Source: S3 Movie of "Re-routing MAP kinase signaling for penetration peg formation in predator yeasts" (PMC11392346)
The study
The authors mix the predator yeast Saccharomycopsis schoenii, which is known to attack other fungi when starved, with Saccharomyces cerevisiae as prey. They film the mixed cells by time-lapse fluorescence microscopy, and compare wild-type predators with gene deletion mutants.

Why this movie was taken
It shows wild-type S. schoenii next to prey cells, for comparison with a mutant predator filmed in the same way. S. schoenii cells are elongated; S. cerevisiae cells are ovoid. Both carry histone H4-GFP, which marks nuclei and is used to follow cell viability. Calcofluor white (CW) binds chitin in cell walls; S. cerevisiae bud scars and bud necks stain brightly. Left panel: brightfield (DIC) with GFP; right panel: CW with GFP; both are shown in grey, so GFP and CW share one tone on the right. The cells are on solid minimal medium (SD in the figure legend, CSM in the methods). The printed clock, in minutes, runs from 0' to 376', about 4 min per frame. Scale bar probably 5 µm, as in the matching figure.

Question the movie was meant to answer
How do the predator and the neighbouring prey cells grow and behave relative to each other over time, and do the wall and nuclear signals change?

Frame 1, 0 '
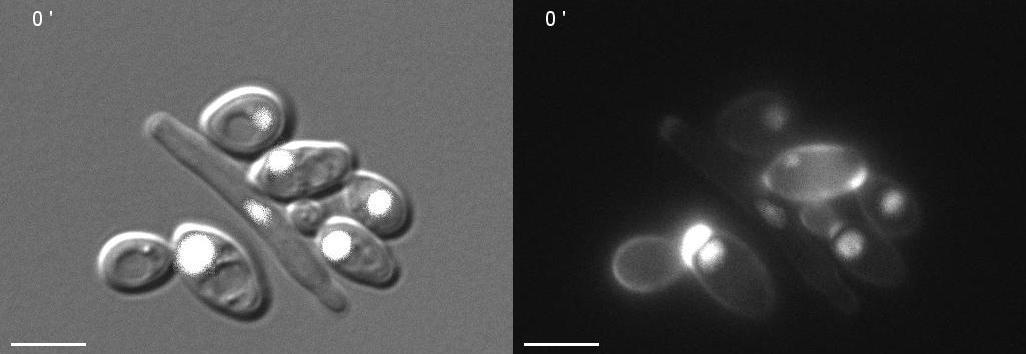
A single *S. schoenii* cell lies among *S. cerevisiae* prey, touching or nearly touching several of them. From other work, *Saccharomycopsis* species cannot assimilate sulfate and so need organic sulfur such as methionine. When starved, they attack other fungi by driving a narrow penetration peg through the prey wall, then kill the cell and feed on its contents. The prey's main barrier is its wall of glucan, mannoprotein and a little chitin. Calcofluor reports exposed chitin, so it could reveal wall damage or a repair response, while H4-GFP shows whether each nucleus persists, divides or is lost.

At the start, the prey look intact, with refractile outlines, visible vacuoles and compact nuclei. At least two are in the budding cycle. In the large mother-bud pair, the mother's nucleus sits close to the chitin-rich neck and the bud has none visible, consistent with a stage before nuclear division. A smaller cell on the other side of the predator carries a small bud without a nucleus. One prey cell pressed against the predator already stains more strongly around its wall and at its poles, perhaps from bud scars or earlier wall stress. The predator has one fainter nucleus, a weakly stained wall, and no visible peg, so contact exists but attack is not yet evident.

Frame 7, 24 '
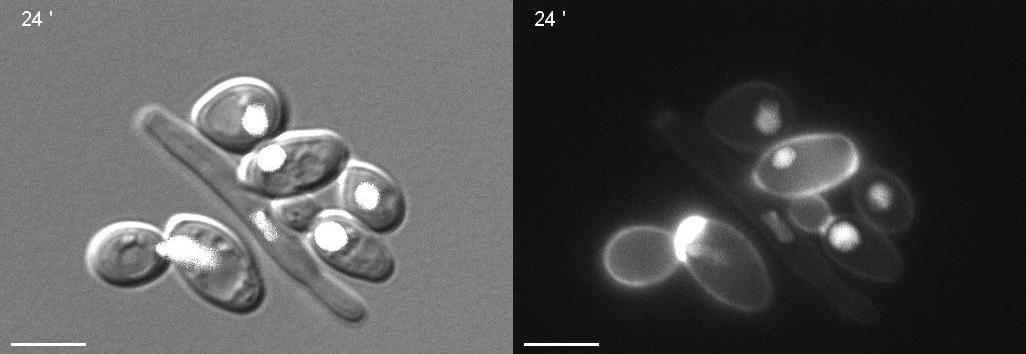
The predator is growing before it visibly attacks. *S. schoenii* extends one pole by about 2 µm relative to its neighbours (if the bar is 5 µm), while its opposite end barely advances. The extending tip passes beyond the adjacent budded prey cell, and no peg is visible. Such one-sided growth implies polarized delivery of membrane and wall enzymes, probably fuelled by stored nutrients or residual organic sulfur. Its H4-GFP signal looks small at 8', then from 12' stretches along the cell axis, possibly compaction followed by early mitosis, though no separate daughter nuclei have resolved.

The prey remain active too. In the large mother-bud pair, chromatin starts stretching around 12–16' and reaches the bright neck by 24', with its leading end just at the bud side. This suggests anaphase, when the spindle draws one chromosome set into the bud. The smaller bud enlarges modestly and still lacks a nucleus. All prey nuclei persist, and the strongly calcofluor-stained prey cell shows no clear wall change, so contact has not yet brought visible damage.

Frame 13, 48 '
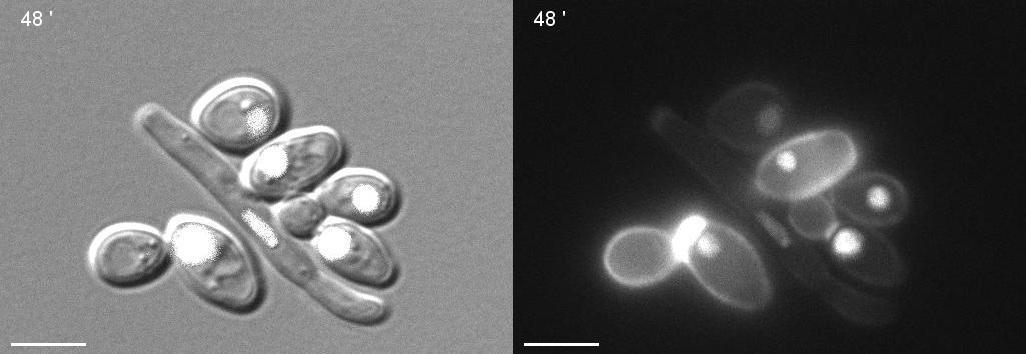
The predator keeps elongating from the same pole, adding roughly 1.5–2 µm, and its tip now curves around the end of the adjacent budded prey cell. This could reflect reorientation of the growth machinery or mechanical deflection; no penetration peg is visible. Its H4-GFP remains a single rod, slightly longer by 48', so an axially stretched or confined nucleus now seems as plausible as early mitosis.

The large prey pair does not complete chromosome separation. At 28' a small, bright H4-GFP spot lies on the bud side of the neck; by 32' the main mass has withdrawn and rounded up in the mother. From 32' to 48' a weak, grainy fluorescent speck remains in the bud beside its vacuole, without forming a full nucleus. The nucleus probably made an excursion through the neck, perhaps leaving a little chromatin behind, although a fluorescent vacuolar granule could look similar.

The prey cell beside the predator's non-growing end loses H4-GFP brightness at 44–48' while other nuclei stay bright. This may be early decline, but the nucleus may simply have left focus. A neighbouring prey cell swings abruptly toward the small bud by 36', probably repositioned passively. No prey wall visibly fails.

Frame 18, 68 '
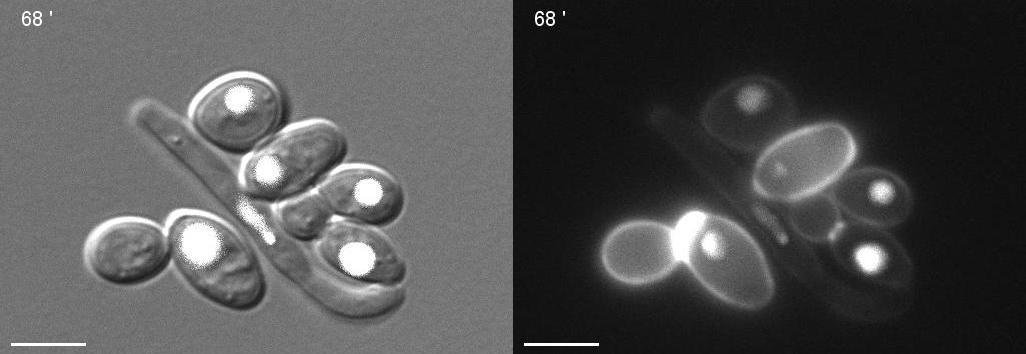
The predator is wrapping around its neighbour rather than growing past it. From the same pole, the *S. schoenii* tip advances a little over 1 µm and hooks along the far end of the adjacent budded prey cell, making the predator's front part more curved. Sustained contact could steer tip growth through adhesion, or the prey may simply deflect it. No peg or wall breach is visible, and the predator's H4-GFP remains a single axial rod, so nuclear division is still unsupported.

The enclosed prey cell still looks alive: its bright, compact nucleus moves from near the chitin-rich neck to mid-mother, while its small bud remains without a visible nucleus. This probably reflects cytoskeletal repositioning before division. The prey beside the predator's non-growing end relocates its nucleus and regains H4-GFP brightness by 68', so its earlier dimming was probably focus or movement, not decline. The large mother-bud pair still has one nucleus, in the mother, and no prey wall shows a clear new calcofluor response.

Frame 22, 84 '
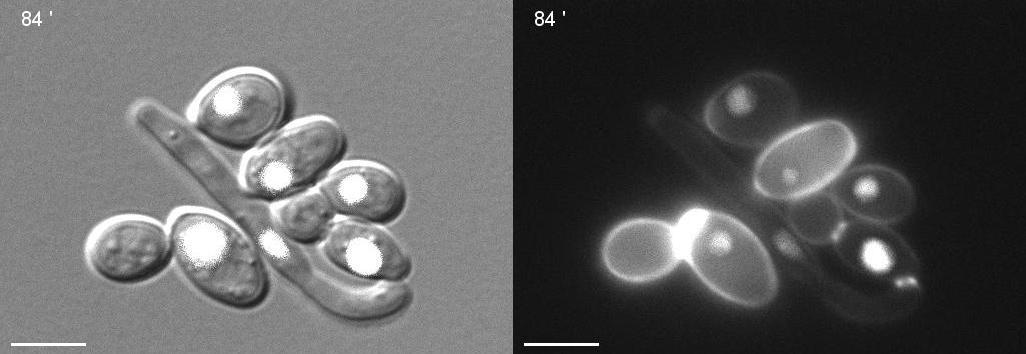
The predator has probably begun its attack. A calcofluor-bright spot, faint at 72' and clear from 76', appears where the curved *S. schoenii* tip meets the far end of the enclosed prey cell, and by 84' it is a short, two-part bar. This local chitin signal probably marks a forming penetration site, but I cannot tell whether the chitin belongs to a predator peg or collar, or to prey wall being exposed or reinforced. A new prey bud ring is less likely, because that cell still carries its earlier bud. The tip advances little relative to the prey, consistent with growth being redirected from elongation toward penetration.

The predator's rod-shaped nucleus shortens to an oval by 84' without producing two nuclei, which weakens the earlier mitosis reading. The attacked prey keeps a bright, compact H4-GFP nucleus and a smooth outline, so any breach has not yet visibly killed it. Neighbouring prey show no comparable new chitin spot.

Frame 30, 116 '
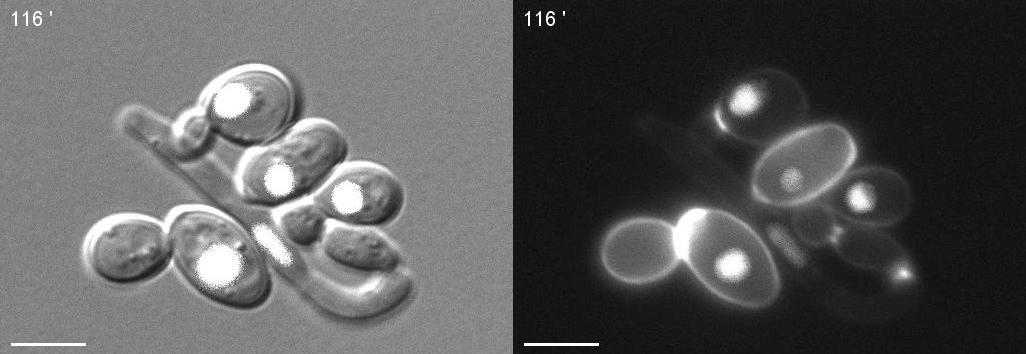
The *S. schoenii* attack has killed its prey, and the wall signal came first. Within one 4-minute step after 84', the enclosed prey cell's H4-GFP collapses into dim fragments. By 100' it is gone, while neighbouring nuclei stay bright, arguing against bleaching. Its cytoplasm turns coarse and refractile at 88–96', then flattens. The bud follows the same course, and both compartments shrink by 116', as expected if they still share cytoplasm through the neck. Penetration probably broke the membrane, with acidification or proteolysis extinguishing GFP; shrinkage fits loss of turgor and possibly feeding, though transfer is not visible.

The calcofluor signal at the contact nearly doubles in the same step as the nuclear collapse, then stays strong to 108'. It looks smaller at 116', but the dead pair's neck chitin blurs into two dots at the same time, so this is probably focus. Penetration pegs of this species are described as chitin-rich (PMC13608737), which would fit, but the stain cannot say whose chitin it is. The predator's tip hardly extends, and its single nucleus becomes rod-shaped again without dividing.

The prey beside the predator's non-growing end starts a bud by about 96', with a chitin-bright base. Killing is therefore local: touching the predator's flank does not stop growth.

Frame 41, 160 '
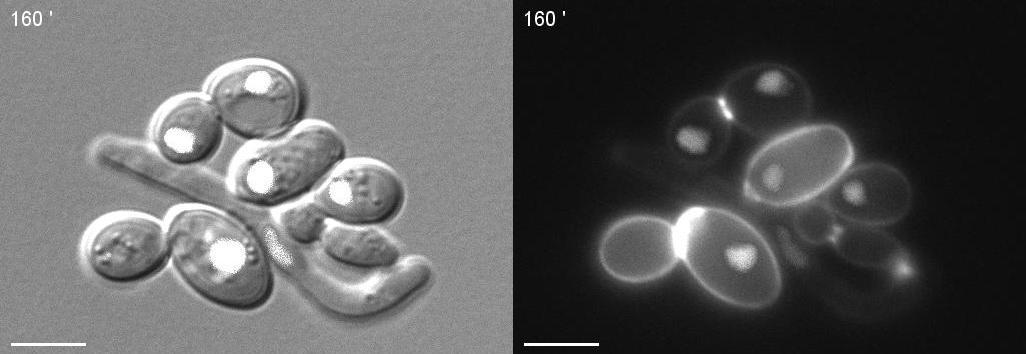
The predator's tip resumes growth after the kill. *S. schoenii* extends by roughly 1.5 µm over 44 minutes, carrying its tip past the dead prey. The calcofluor deposit at the killing site is bright at 124–136' and persists; its softer look at 152–160' is probably focus, because its total signal falls less than its peak. Material from the prey may fuel this growth, but the corpse shrinks little further and transfer is not visible, so stored reserves remain possible. The predator keeps one nucleus.

The prey touching the predator's rear flank completes chromosome segregation. Its bud enlarges while the nucleus waits near the chitin-rich neck until 144'; by 148' mother and bud each carry separate H4-GFP, which then moves apart. The expanding bud probably pushes the predator's rear aside, as that end pivots without clear lengthening.

The large mother-bud pair still has no bud nucleus, and its bud becomes more granular. This suggests delayed division, perhaps from starvation or checkpoint arrest, without visible attack.

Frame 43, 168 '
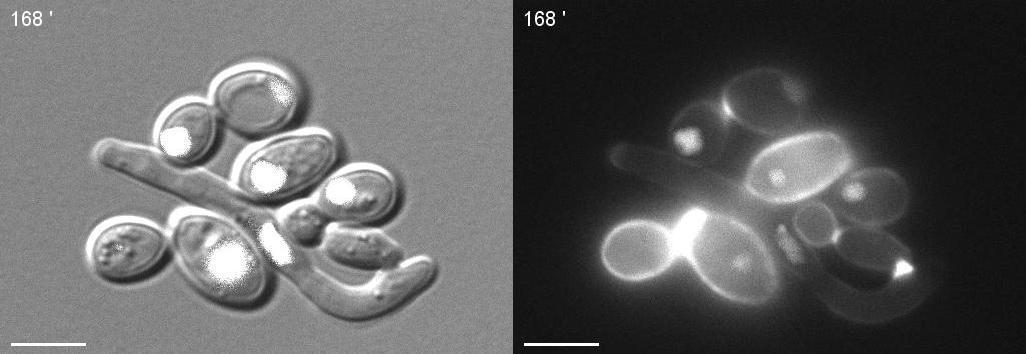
The killing site still holds a compact chitin deposit. At 168' a focal shift brings the predator into sharper view, and the calcofluor signal between the *S. schoenii* tip and the dead prey resolves into a bright wedge at the prey's end. Whose chitin it is remains open: a peg or collar left in place by the predator and wall material added by the prey before death would look alike.

The dead mother and bud keep weak, mostly continuous wall outlines but no nuclear H4-GFP, even in this plane. This fits killing through a small local breach, with the emptied walls left standing rather than digested wholesale. The predator keeps one rod-shaped nucleus, and its tip barely advances in 8 minutes.

In the recently divided prey pair, the larger cell's nucleus moves farther from the chitin-rich neck by 164', before the focus changes, consistent with post-mitotic repositioning. The large mother-bud pair still has no bud nucleus, and its mother's dimmer H4-GFP at 168' is probably focal, not decline.

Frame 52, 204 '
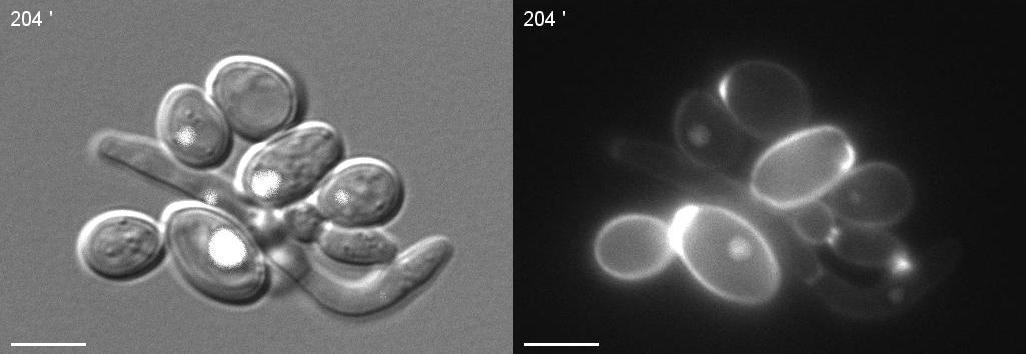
The predator divides its nucleus about 100 minutes after its kill. In *S. schoenii*, the H4-GFP rod lengthens to a thin streak by 180' and separates at 184'. At 188' one H4-GFP mass lies at mid-cell and another, smaller one has reached the curved front part, in the brightfield-GFP view as well as with calcofluor, so both are nuclear. By 200' the rear nucleus lies well back in the rear half. This is mitosis along the cell axis, with the two sets moving far apart within 8–20 minutes. A short calcofluor bar across the cell between them appears by 204', probably a septum. A small rounded body rises at mid-cell from about 180' and a second by 196', probably new buds or branches growing out of plane. The tip also gains 1.5–2 µm, so resources, plausibly from the prey, now support growth and division.

The recently divided prey pair separates: the smaller cell enlarges, then pivots abruptly by 196–200', leaving the chitin-rich scar on its partner. That partner's H4-GFP disappears by 184', but its smooth outline makes loss of focus likelier than death. The strongly stained prey shows a chitin patch at its far pole, perhaps a bud site or scar.

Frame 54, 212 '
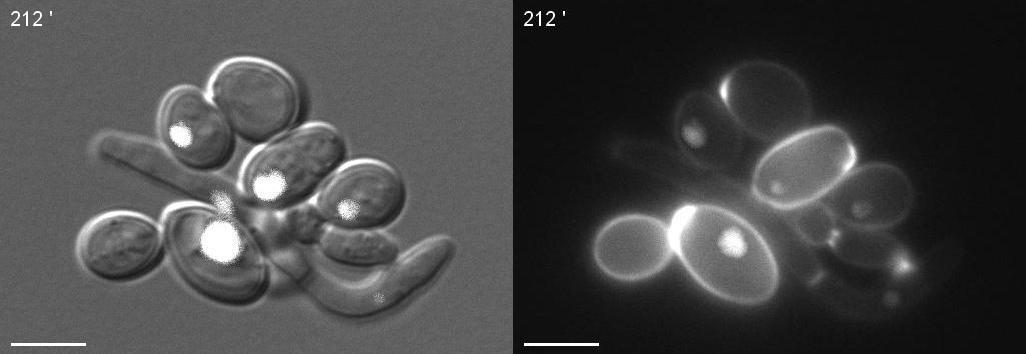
The predator's division holds: *S. schoenii* has two nuclei in one filament. The front nucleus stays visible in the curved part in the brightfield-GFP view at 208–212', and the short calcofluor-bright bar still crosses the predator between the two nuclei, now brighter than at 204'. It is probably a chitin septum dividing front and rear compartments, though a scar or bud base at that spot would look similar.

The rear nucleus moves about 0.8 µm toward mid-cell and elongates by 212', probably pulled by microtubules toward the rounded bodies there, which could be new buds. The tip barely advances, so growth may have paused during division.

The dead prey keeps its chitin wedge and emptied walls. Other nuclei brighten together, suggesting focus. The large mother-bud pair still lacks a bud nucleus, and no second prey shows attack.

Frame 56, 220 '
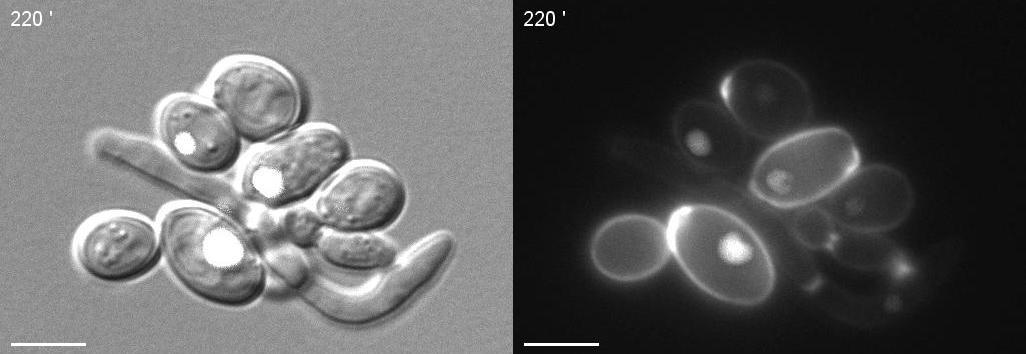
The predator holds its position while its two nuclei settle after division. The *S. schoenii* tip does not measurably advance in 8 minutes, and the chitin bar between front and rear compartments persists, as expected of a septum, although a bud base remains possible. The rear nucleus shifts only slightly farther toward mid-cell and dims, probably as it leaves the focal plane toward the rounded bodies there. One of these, next to the bar, looks better defined by 220', which fits an emerging bud or branch, but a focal change could also sharpen it. The front nucleus remains faintly visible.

The prey cell that kept the chitin scar after separation shows a faint central H4-GFP spot again at 220', supporting my reading that its nucleus had left focus, not died. Granules and vacuoles look sharper in several prey at once, so this is probably focus or illumination, not a shared stress response. The large mother's bud remains anucleate, and the dead prey's chitin wedge persists.

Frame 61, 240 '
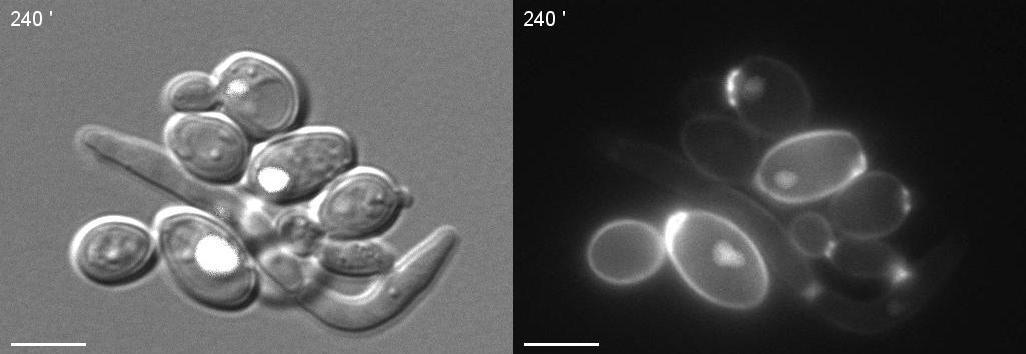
Two prey cells re-enter the budding cycle within a few micrometres of the kill. The partner that kept the chitin scar pushes out a bud beside it at 224–228', and the bud enlarges steadily. Its H4-GFP returns by 232', close to the new neck, confirming that this nucleus had only left focus. Budding beside the last scar fits the axial pattern of haploid *S. cerevisiae*. The smaller daughter has not budded, as expected if it must first reach a critical size. It loses H4-GFP by 232' but stays smooth and full, so defocus is likelier than death.

The prey cell flanking the dead pair gains a chitin signal at its outer pole by 228', before a small bud protrudes at 236–240'. This fits a chitin ring at the bud base, not predator damage.

*S. schoenii*'s rear pole creeps outward by about 0.7 µm, suggesting slow growth there, while its front tip barely moves. The chitin wedge persists, and no second attack is visible.

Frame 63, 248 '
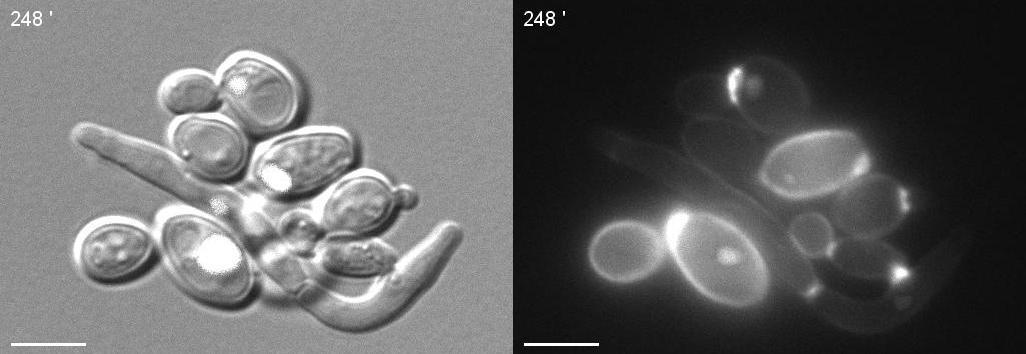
Two prey cells keep budding around the kill while *S. schoenii* stays nearly still. The bud on the prey flanking the dead pair enlarges over these 8 minutes and now stands out as a round knob over its chitin-rich base, and the bud beside the old scar grows slightly. Proximity to a corpse and its killer has therefore not halted their cell cycles.

The smaller daughter shows a faint central H4-GFP spot at 244' that is lost again at 248', which supports defocus over death. The large prey's nucleus also brightens and then dims as focus shifts, and its bud remains anucleate.

That shift at 248' sharpens the predator: its rear nucleus reappears behind the rounded bodies, and the chitin bar ahead of them is crisp, as expected of a septum. Its poles advance by at most about 0.3 µm, close to measurement error. The chitin wedge persists at the kill site, with no second attack visible.

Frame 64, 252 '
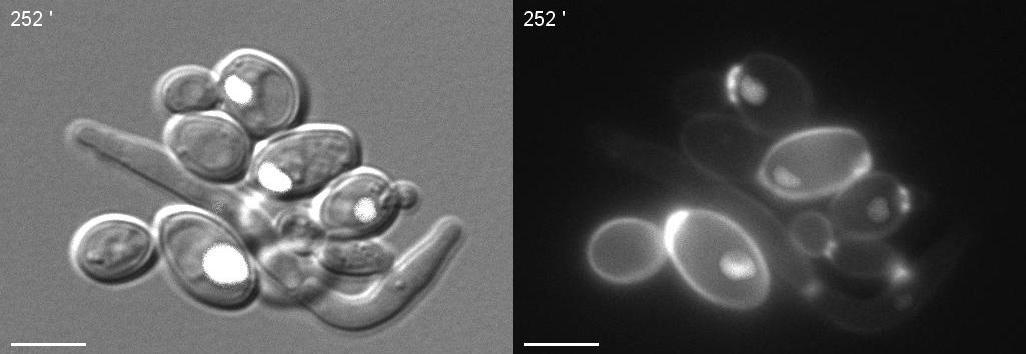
The system barely changes in these 4 minutes, but a focal shift helps confirm which prey are alive. The budding prey flanking the dead pair shows a compact H4-GFP nucleus in its bud-side half, where none was visible at 248', so this neighbour of the kill is alive as well as budding. Its small bud still has no visible nucleus, consistent with a stage before nuclear division. The prey budding beside its old scar also has a brighter nucleus close to the chitin-rich neck, as expected before chromosome segregation.

In the large mother-bud pair, the nucleus sits roughly 0.6 µm farther from the neck, and the bud remains anucleate, so division still looks stalled.

The rear nucleus of *S. schoenii* nearly disappears in this plane, as do details of the rounded bodies beside it, so defocus is likelier than nuclear loss. The predator's poles hardly move, the chitin wedge persists at the kill site, and no new penetration site is visible.

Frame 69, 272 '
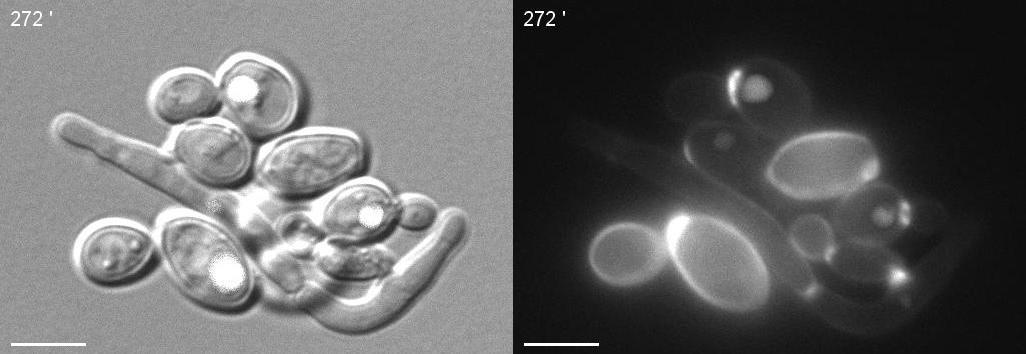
One prey nucleus drops out of view, but nothing else looks like a second kill. In the strongly calcofluor-stained prey, H4-GFP is bright near one pole at 260', then dims at 264' and 268' as it shifts toward mid-cell, and is gone at 272' while other prey nuclei remain. A moving nucleus leaving the focal plane would do this. The first victim differed: its nucleus broke up within one 4-minute step, its cytoplasm turned refractile, and a chitin spot preceded death. This prey keeps a full, smooth wall and the granular cytoplasm it already had, with no new chitin spot. Loss of the nucleus is not excluded, but killing is unsupported.

The large mother's H4-GFP stays bright in the brightfield view at 272', although calcofluor haze hides it in the other; her bud remains anucleate.

The smaller daughter regains a nucleus from 260', confirming survival, and gains a chitin crescent facing the predator, perhaps a future bud site or wall response. Both budding prey keep growing. *S. schoenii*'s rear pole advances about 1 µm, its front tip less, while the rounded mid-cell bodies now bulge past its edge, as expected of growing branches.

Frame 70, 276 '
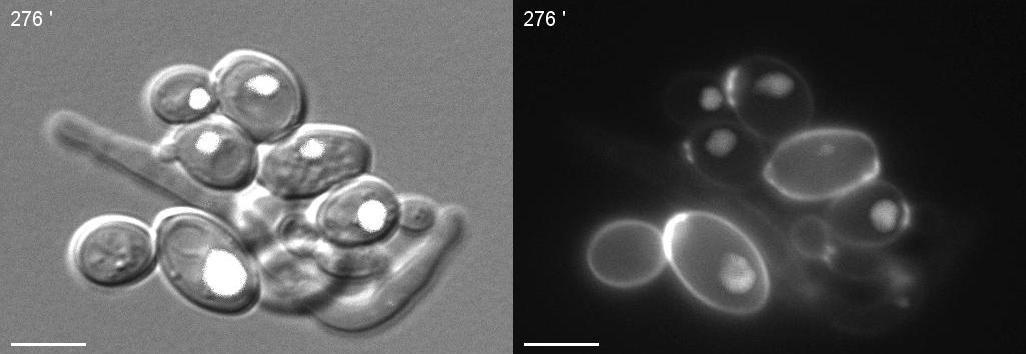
Prey around the kill are alive and dividing. The strongly calcofluor-stained prey again shows a compact H4-GFP nucleus at 276', now farther along the cell than at 260', so the nucleus had moved through another focal plane and the cell is alive. Its cytoplasm remains coarse, so stress is possible, but there is no evidence of a second kill.

The prey that kept the old scar appears to have completed chromosome segregation. At 272' it had one large nucleus against the chitin-rich neck; now a smaller nucleus sits in its bud and another lies farther back in the mother, as expected when the anaphase spindle elongates through the neck. The smaller daughter has a small knob at its former chitin crescent, making a bud site likelier than a wall response.

The large mother's H4-GFP is bright in both views, so its dimming in the calcofluor view was focal, although its bud remains anucleate. *S. schoenii* barely advances, and its blurred chitin wedge reflects the same focal shift.

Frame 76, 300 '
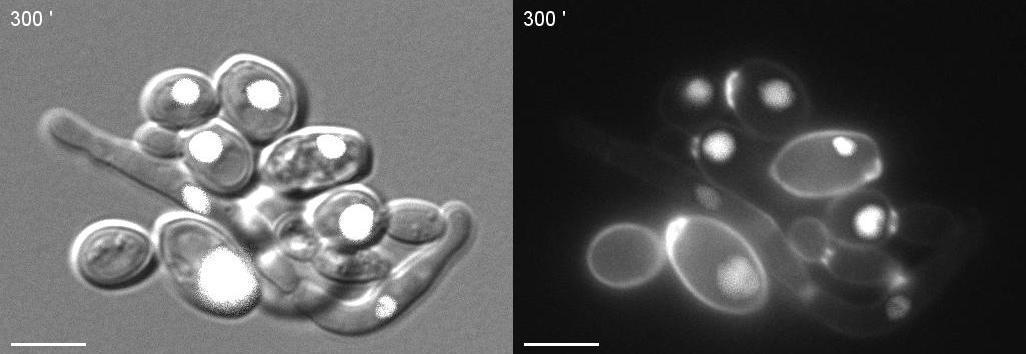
*S. schoenii* turns its front tip toward a second prey. The bud beside the dead pair has enlarged until it meets the tip; at 288' the tip is swollen and bent, and by 300' it hooks around the bud's far end. A similar hook preceded the first kill, so this may be contact-guided growth, although the enlarging bud could also deflect the tip. No chitin spot marks the new contact, and the old wedge persists at the kill site.

Prey still proliferate. The two H4-GFP nuclei in the scar-bearing prey and its bud persist, and the bud's nucleus moves from the neck toward the cell centre, supporting completed segregation. The smaller daughter's knob grows into a clear bud against the predator's rear flank. This bud and the one at the predator's tip show no nucleus, while their mothers' nuclei sit on the neck side, as expected before anaphase.

The predator remains binucleate: compact rear and front nuclei stand out at 300', when all nuclei brighten together, probably an imaging change. Its rear pole gains perhaps 0.5 µm.

The strongly stained prey keeps its nucleus, but its cytoplasm turns markedly coarser at 296–300' while its neighbours stay smooth. This could be vacuole fragmentation or stress, though focus may contribute. The large mother's bud remains anucleate.

